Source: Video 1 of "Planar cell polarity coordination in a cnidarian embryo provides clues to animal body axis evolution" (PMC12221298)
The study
The authors ask how cells in the outer epithelium of the embryo acquire polarity in the plane of the tissue (planar cell polarity, PCP), and what the ligand Wnt3 and core PCP proteins do in this. They read polarity from the position of the ciliary basal body within each cell's apical surface.

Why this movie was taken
Fixed embryos give only snapshots, so they filmed a living embryo at the blastula stage. Eggs were injected with mRNAs for PH-Venus (cell membranes; apparently the cyan here, though green in the paper's figure) and Poc1-mCherry (basal bodies/centrioles; magenta). Single panel; field of view 193 µm, scale bar 50 µm, played at 570 times real speed. No clock is printed and the frame interval is not given. It is not stated whether this embryo is unmanipulated or Wnt3-manipulated, and the oral-aboral axis is not marked in the frames.

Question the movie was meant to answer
Where do basal bodies lie within the cells of the living blastula, and how do their positions and the cells change over time?

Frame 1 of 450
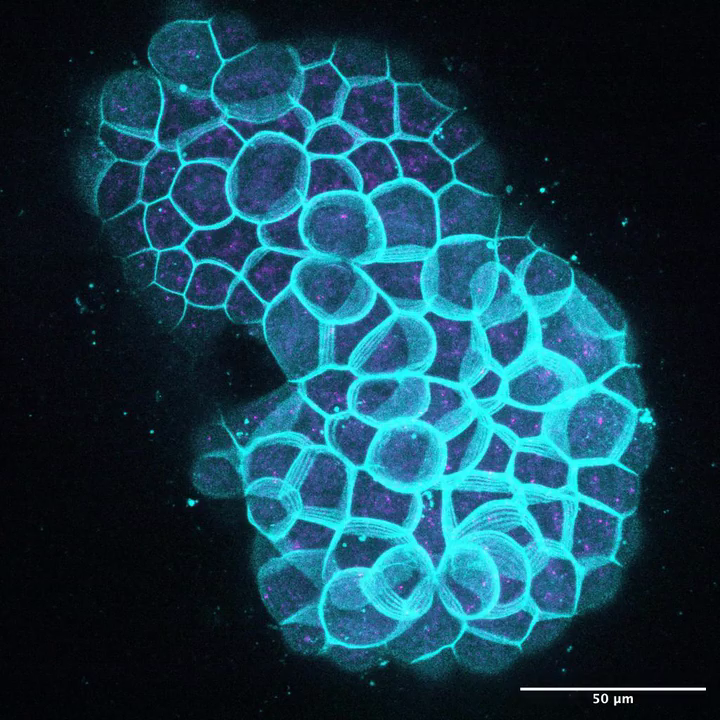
This is a living *Clytia* blastula, in which cleavage has produced many small cells that are organising into an outer epithelium around a central cavity. Each epithelial cell will have an apical face toward the sea water and contacts with its neighbours on its sides. In *Clytia*, as in other ciliated epithelia, a centriole docks at the apical surface as the basal body of a cilium. Its off-centre position there can report planar polarity, which in this embryo depends on Wnt3 and core PCP proteins. PH-Venus outlines the membranes and Poc1-mCherry marks centrioles, so the movie can test whether basal bodies hold a shared bias while cells divide and rearrange.

At present the sheet is still uneven. Flat polygonal cells meet at straight shared borders, while others, up to about 20 µm wide, bulge outward as domes, their stepped contours coming from stacked optical slices. Some domed cells are probably rounding for mitosis; others may simply be weakly adherent. The embryo itself is bent into two lobes around a deep cleft, so it has not smoothed into a sphere. Poc1 appears as small puncta, often two or three in a cell, among weaker speckles. Some may be duplicated centrioles, but tagged Poc1 in early *Clytia* blastulae also forms randomly placed aggregates (PMC2982836), so not every punctum need be a docked basal body. I see no common off-centre direction yet, though one frame cannot exclude a weak bias.

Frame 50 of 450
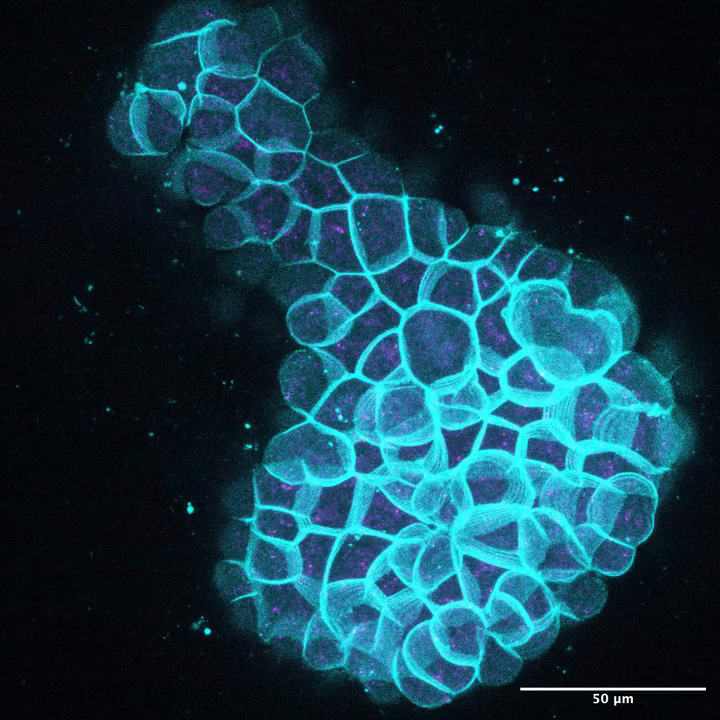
Asynchronous divisions are remodelling the epithelium. A domed cell in the upper lobe indented, narrowed to a dumbbell and became two daughters. A flatter neighbour then rounded up and divided too, as did a large cell beside the cleft, a square-edged one across the lobe from it and domes in the lower lobe, so many of the domes were indeed mitotic cells. One of a touching pair of domes settled back to a polygonal outline without dividing; the pair may be daughters of an earlier division, re-adhering and spreading. A large cell at the right flank is now cleaving, notched more deeply on one side. That fits the unipolar furrows known in cnidarian cleavage, but tilt could exaggerate it.

The embryo also bends more strongly. The cleft widens and remains over 30 µm deep, a second notch of nearly 20 µm opens on the opposite flank, and the upper lobe narrows into a neck and knob. Division, shifting adhesion and cortical tension could all contribute, and so could the embryo rolling.

Poc1 puncta remain scattered, without an evident shared bias. Each division should reposition the centrioles, so any planar bias would have to be kept or re-established afterwards.

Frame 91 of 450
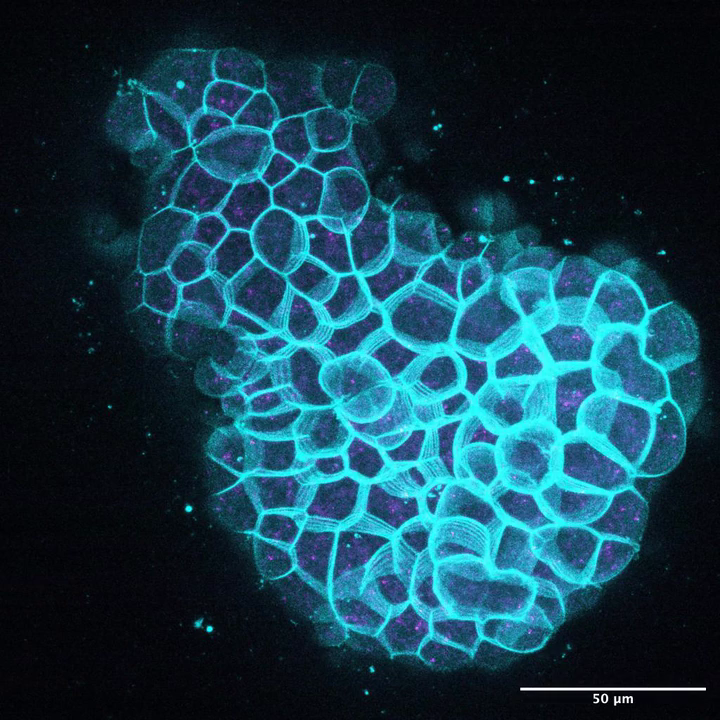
The embryo is now starting to close its cleft and round up. The neck first stretched until it was only a few cells wide, with the cleft up to about 50 µm deep, so the neck was transient. Domed cells from the two lobes then met across the notch around a small dark gap, and the gap is now gone, leaving a broad, continuous sheet with crowded cells at the former notch. Much of this sheet first appears as blurred shapes beyond the margin that then sharpen, so whole groups of cells rise from deeper levels as the embryo unbends or rolls. Facing cells probably adhered where they met, perhaps under cortical tension. Shallower notches of roughly 15 and 25 µm remain on the left and upper right flanks.

Divisions continue alongside. The notched cell on the right flank has split. The large central dome elongated and divided into daughters of seemingly unequal size, perhaps because of tilt, and both are settling back toward polygonal outlines. Two more cells, on the right flank and near the lower edge, are now notched mainly on one side, again consistent with unipolar furrows.

Poc1 puncta still show no evident shared bias; a common planar direction may be hard to establish while neighbours keep changing.

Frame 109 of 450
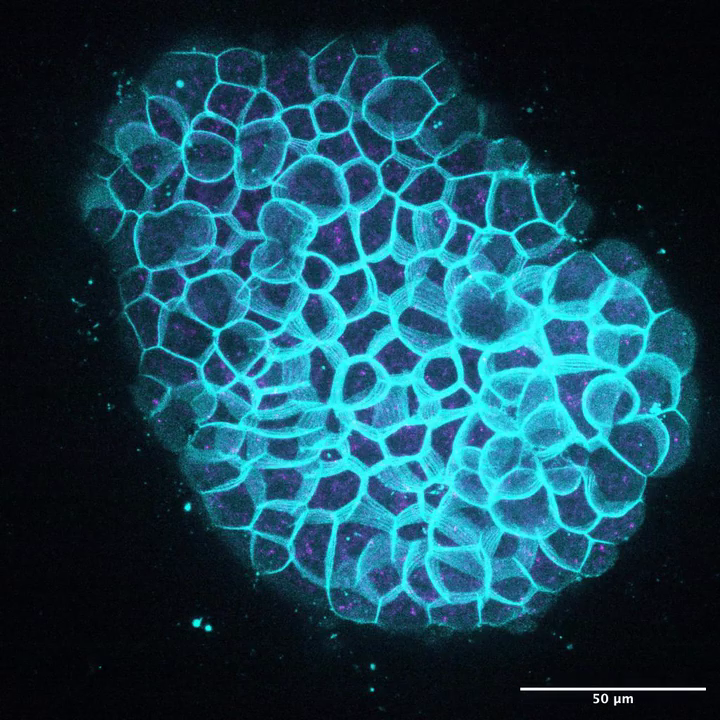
The embryo is rounding into a single oval as its remaining notches fill. On the right flank, polygonal cells progressively come into view and form a continuous sheet. On the left, domed cells still faced each other across a dark gap midway, and that gap has now closed. Narrow, parallel cells beside it suggest that the sheet is compressed or folded there. Adhesion and cortical tension may drive this, although rolling could expose some of these cells.

Divisions continue throughout. In the upper lobe, an elongated cell split into two rounded daughters, and a neighbour rounded, lengthened and is now a dumbbell, indented on both sides. Right of centre, a flat polygonal cell swelled into a dome and is now heart-shaped, cut from one edge: the clearest candidate yet for a unipolar furrow. The notched cell near the lower edge divided, and its daughters have already flattened.

Poc1 puncta are easier to see in flat cells than in domes, perhaps because mitotic centrioles lie deeper at spindle poles. I still see no shared bias.

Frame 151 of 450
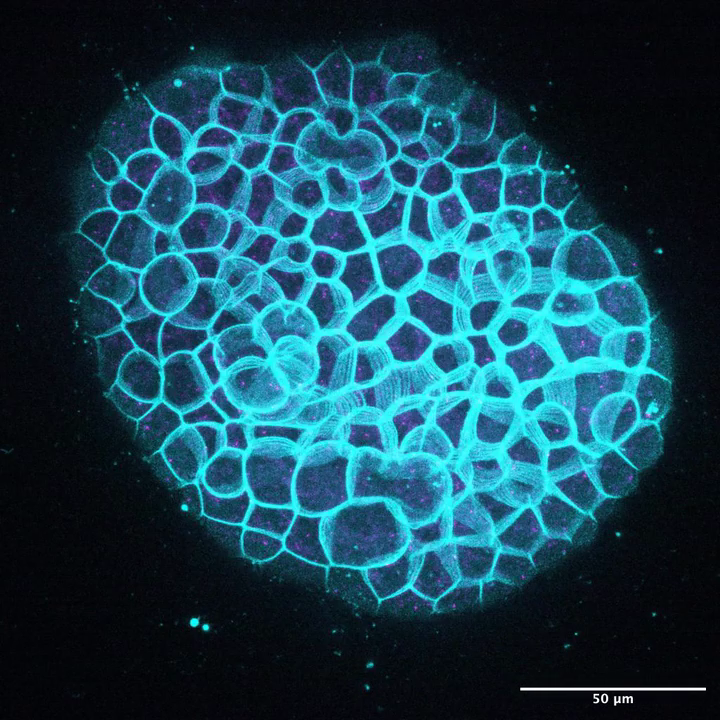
The embryo is smoothing into one oval epithelium. The shoulder notch on the right flank, about 11 µm deep at the start, fills, and the crowded domes beside it, many of them recently divided, spread and flatten into polygons with shared borders. The compressed, narrow cells on the left also widen in part, so that fold is relaxing. Post-mitotic re-adhesion and cortical tension are probably levelling the surface, although rolling could contribute. Two small pits among the lower cells, ringed by converging borders and holding PH-Venus specks, shrink in turn; the second is lost beside a swelling cell, which may have sealed it or merely covered it.

Divisions remain asynchronous. The heart-shaped cell finished cleaving, and its daughters have since flattened. In the lower sheet, a cell rounded beside the second pit and is now elongated and notched mainly from one edge, another candidate unipolar furrow, while its neighbour is only now rounding. An upper cell, by contrast, is indented on both sides, so furrow geometry varies, or tilt makes it seem so.

Poc1 puncta still lack an evident shared bias, even in flattened cells.

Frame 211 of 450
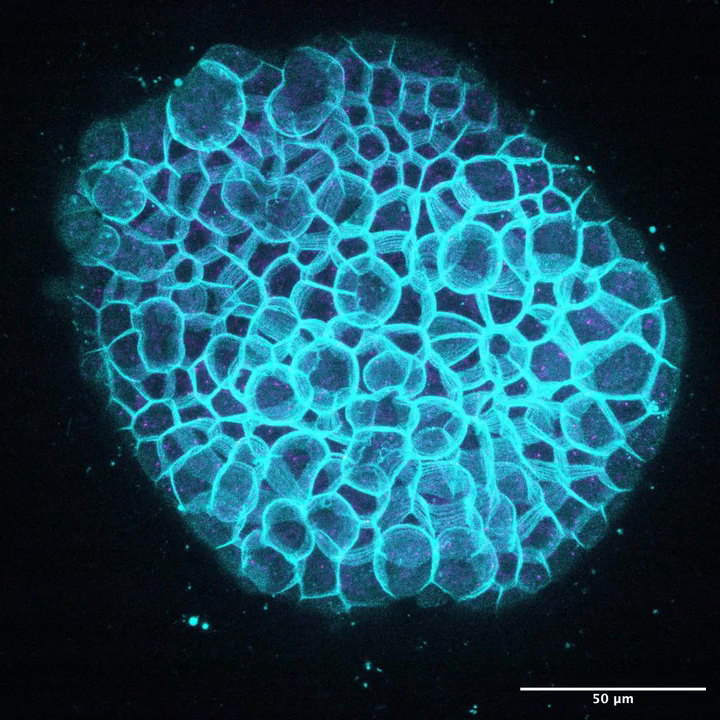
The blastula is passing through a burst of cell division, and its surface becomes bumpy again as many cells round up within a short interval. Both notched cells I last described, upper and lower, complete cleavage. The swelling cell beside the lower one elongates and divides soon after, and flat polygonal cells in the centre then dome and split. The upper left flank bulges latest: two large domes now stand there, one indented on its inner side, while a cell below them is heart-shaped and another on the left is slightly waisted. This might be a loosely synchronised wave, but the spread is patchy.

The smoothing I described was therefore temporary. Mitotic rounding probably loosens lateral contacts and pushes neighbours into the narrow, lens-shaped outlines now seen between domes. The long compressed band across the lower sheet breaks up into smaller cells, so division may help relieve the fold.

Several domes carry wrinkles and PH-Venus specks, perhaps excess membrane. Poc1 puncta still show no evident shared bias.

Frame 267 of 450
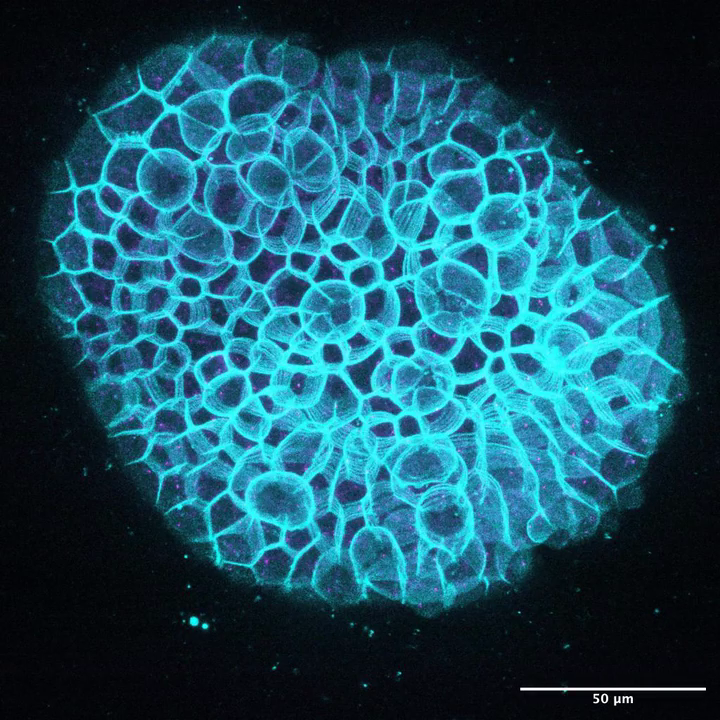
The burst of division is subsiding across the centre and left, where small polygonal cells again share straight borders. The upper left flank is among the last regions to divide: its two large domes and its heart-shaped and waisted cells become daughter pairs, then another large dome is cut mainly from its outer side and splits. A neighbouring dome follows, and daughters partly flatten. This late flank fits a patchy wave, although domes on the upper right also divide, and the outer-side cut is another candidate unipolar furrow.

The embryo also bends again slightly. The upper left flank swells outward and more cells come into view, while shallow notches, about 7 µm deep, form at the upper and lower right margins. On the lower right, compact polygons give way to long, narrow outlines, and borders converge on a bright focus near the right flank. The sheet is probably buckling or puckering there, perhaps through uneven tension or crowding, but rolling could show lateral walls edge-on and exaggerate this. Nothing here establishes ingression.

Poc1 puncta still show no evident shared bias.

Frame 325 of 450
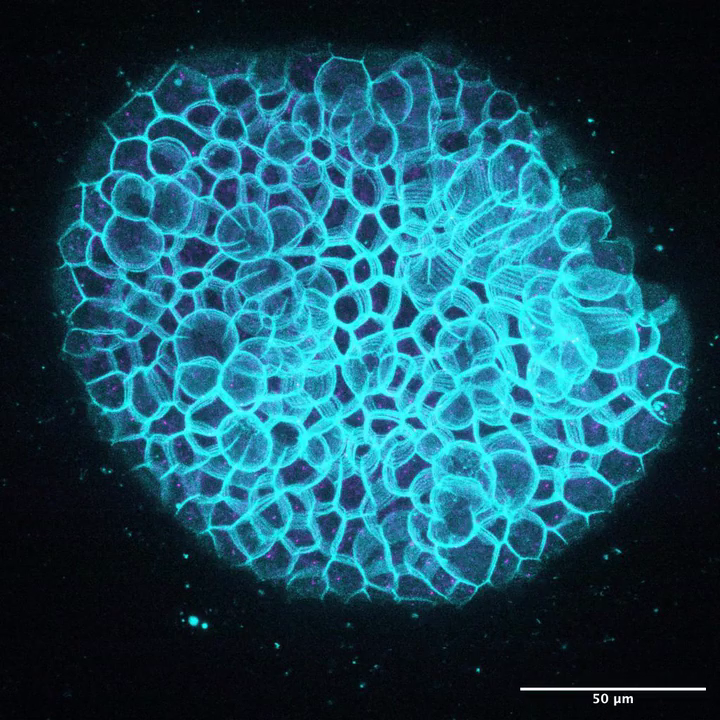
Division continues in scattered cells rather than subsiding everywhere, while the epithelium rounds up and then buckles in a new place. Near the top, one large dome is waisted and splits early, and another elongates and divides later. Right of centre, a dome narrows to a dumbbell, separates and flattens into the sheet, again fitting mitotic rounding followed by re-spreading. A lower-right dome swells later and is now part of a crowded, indented cluster, probably during or just after cleavage.

The two shallow right-margin notches fill, and the long outlines on the lower right give way to compact polygons, so that distortion was reversible. Compressed, overlapping walls now lie on the upper right. At the former bright focus, a large dome swells, becomes kidney-shaped, notched deepest from one side, and apparently splits, leaving a tight cluster of bulging cells beside a fresh notch. Mitotic rounding thus helps build this new fold, with crowding or uneven tension perhaps adding to it, though rolling could contribute; no cell can be followed inward.

Poc1 puncta still show no evident shared bias, even in flat cells.

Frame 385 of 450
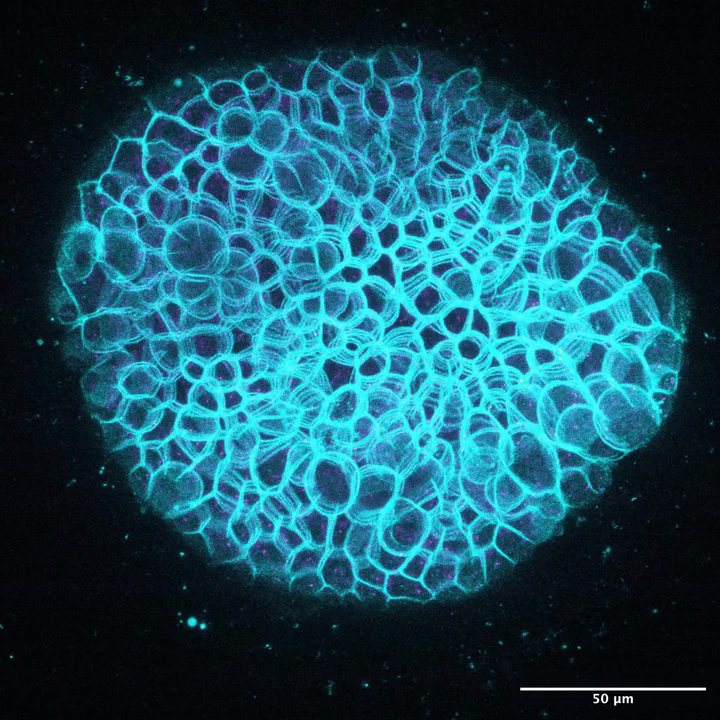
The epithelium is recovering from its right-flank buckle while scattered cells keep dividing. The fresh notch fills early, and the tight cluster of bulging cells beside it opens into a continuous, mostly polygonal sheet, so this fold too was transient. Re-adhesion and spreading after mitosis probably help level it, though rolling may contribute.

Right of centre, a wrinkled dome gives way to small cells meeting at a star of borders, probably after cleavage. A narrow, ring-like outline with walls radiating from it then persists there. This rosette-like packing could reflect a constricted apical surface or simply crowding, but no cell is seen to ingress.

Elsewhere, the overlapping lower-right domes flatten, then new domes swell nearby, one becoming heart-shaped and apparently splitting, and a shallow margin notch, about 7 µm deep, opens briefly among them. On the left, two large domes pinch and divide midway; an upper-left dome becomes a rounded pair late, while another remains large and wrinkled. Mitotic rounding thus keeps disturbing a sheet that repeatedly levels itself.

Poc1 puncta remain faint and scattered, without an evident shared bias.

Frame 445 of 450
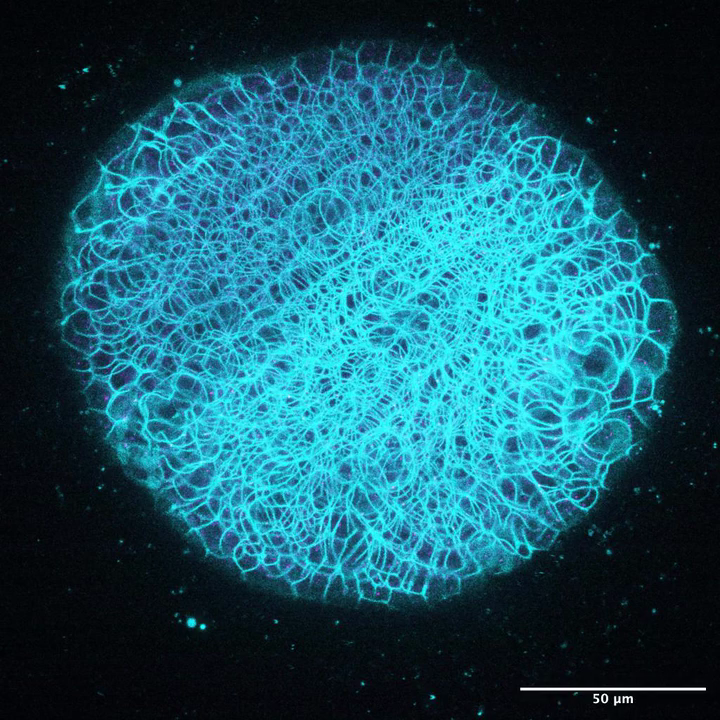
The embryo is probably rocked by its own cilia as they start to beat. Until the last stretch, the blastula carries on as before: on the lower right, a large dome becomes heart-shaped and gives way to smaller cells, other domes swell, and polygonal cells persist around the former rosette. Loose specks beside the upper margin, previously compact, smear into short rows, so the nearby water is probably being stirred. From about frame 421 membrane outlines multiply, first toward the lower left and soon across the sheet, in diagonal rows of repeated arcs. This is not sudden division into tiny cells: an embryo moving while a stack is collected would put each cell in a different place in each slice. Particles stuck beside it stay put, so stage drift is unlikely. Many cells still return to within about 2 µm of their place in successive images until about frame 439, so the embryo at first wobbles back and forth; by the last image few can be matched, and true rotation may be starting. In *Clytia*, ectodermal ciliogenesis follows the blastula stage and drives swimming and rotation (PMC2982836), but no cilia are labelled here, so beating is inferred.

The aligned rows suggest one main axis of motion, which embryo shape or contact could also set, so they do not establish PCP. The margin stays smooth and oval. Poc1 positions can no longer be assigned to cells, so the movie leaves a shared bias undemonstrated, not excluded.

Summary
This living *Clytia* blastula builds its outer epithelium while its cells keep dividing. PH-Venus shows cells doming, many cleaving, and the products spreading back into polygons; rounding probably loosens lateral contacts that later re-form. At frame 1 the embryo is bent into two lobes around a deep cleft. The cleft deepens to about 50 µm at frame 61, closes at its tip by frame 91, and leaves notches that fall below about 7 µm around frame 115. Cells rise into focus from deeper levels during this closure, so unbending or rolling contributes, probably with adhesion and cortical tension. A patchy burst of division roughens the surface from about frame 165 to 225 and subsides by frame 267. The right flank then buckles, where a large dome divides (frames 267–325), and largely levels by frame 385. Visible cell density roughly triples, and typical cell width falls from about 12 to 7 µm. From about frame 421, membrane outlines multiply in aligned rows, so the embryo has probably begun to rock under ciliary beating. Times are frame numbers; each image is held for six frames, giving 75 time points. If the file runs at 30 frames per second, they are about 2 min apart.

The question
The movie answers this partly: clearly for cell changes, poorly for basal-body position. Poc1 puncta lie within many flat cells, best seen at frames 1 and 91, but the brightest punctum per cell points in no shared off-centre direction across the field at frames sampled up to 385. Puncta dim only modestly, but cells shrink, so detected puncta fall from about three per cell to one, and individual centrioles were not followed through division. Early blastula Poc1 puncta can also be randomly placed aggregates (PMC2982836). By frame 445, motion prevents assigning them to cells. A weak, local or late bias therefore remains possible. Frames 91, 211 and 325 show the setting in which polarity must arise: cells that round, divide and re-spread, probably repositioning centrioles. Without a marked oral-aboral axis or known Wnt3 status, the movie cannot test Wnt3 or core PCP function.

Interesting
1. The misshapen blastula becomes a smooth oval and levels later folds (frames 61–151, 325–385). Tissue tension and re-adhesion may correct its shape. I am confident of the change in outline, less so of the cause, because tissue also swings up from depth. Light-sheet imaging of the whole embryo, laser cuts and mild myosin or cadherin inhibition could test this.

2. Some epithelial cells furrow mainly from one edge (around frames 49–151, 241 and 313), others from both sides. The unipolar cleavage of early cnidarian embryos may persist in some cells. My confidence is moderate, because tilt can mimic it. Imaging myosin and spindles in 3D would test this, and would show whether furrow side predicts centriole position afterwards.

3. The aligned rows at frames 433–445 suggest rocking along one main axis, with many cells returning to nearly the same place between images until about frame 439, while loose specks outside the embryo smear. Cilia may have begun to beat before their directions are well coordinated. I am fairly confident of the motion, but unsure of its cause. Fast imaging of labelled cilia, flow tracking, and comparison with Wnt3- or PCP-depleted embryos could test this.

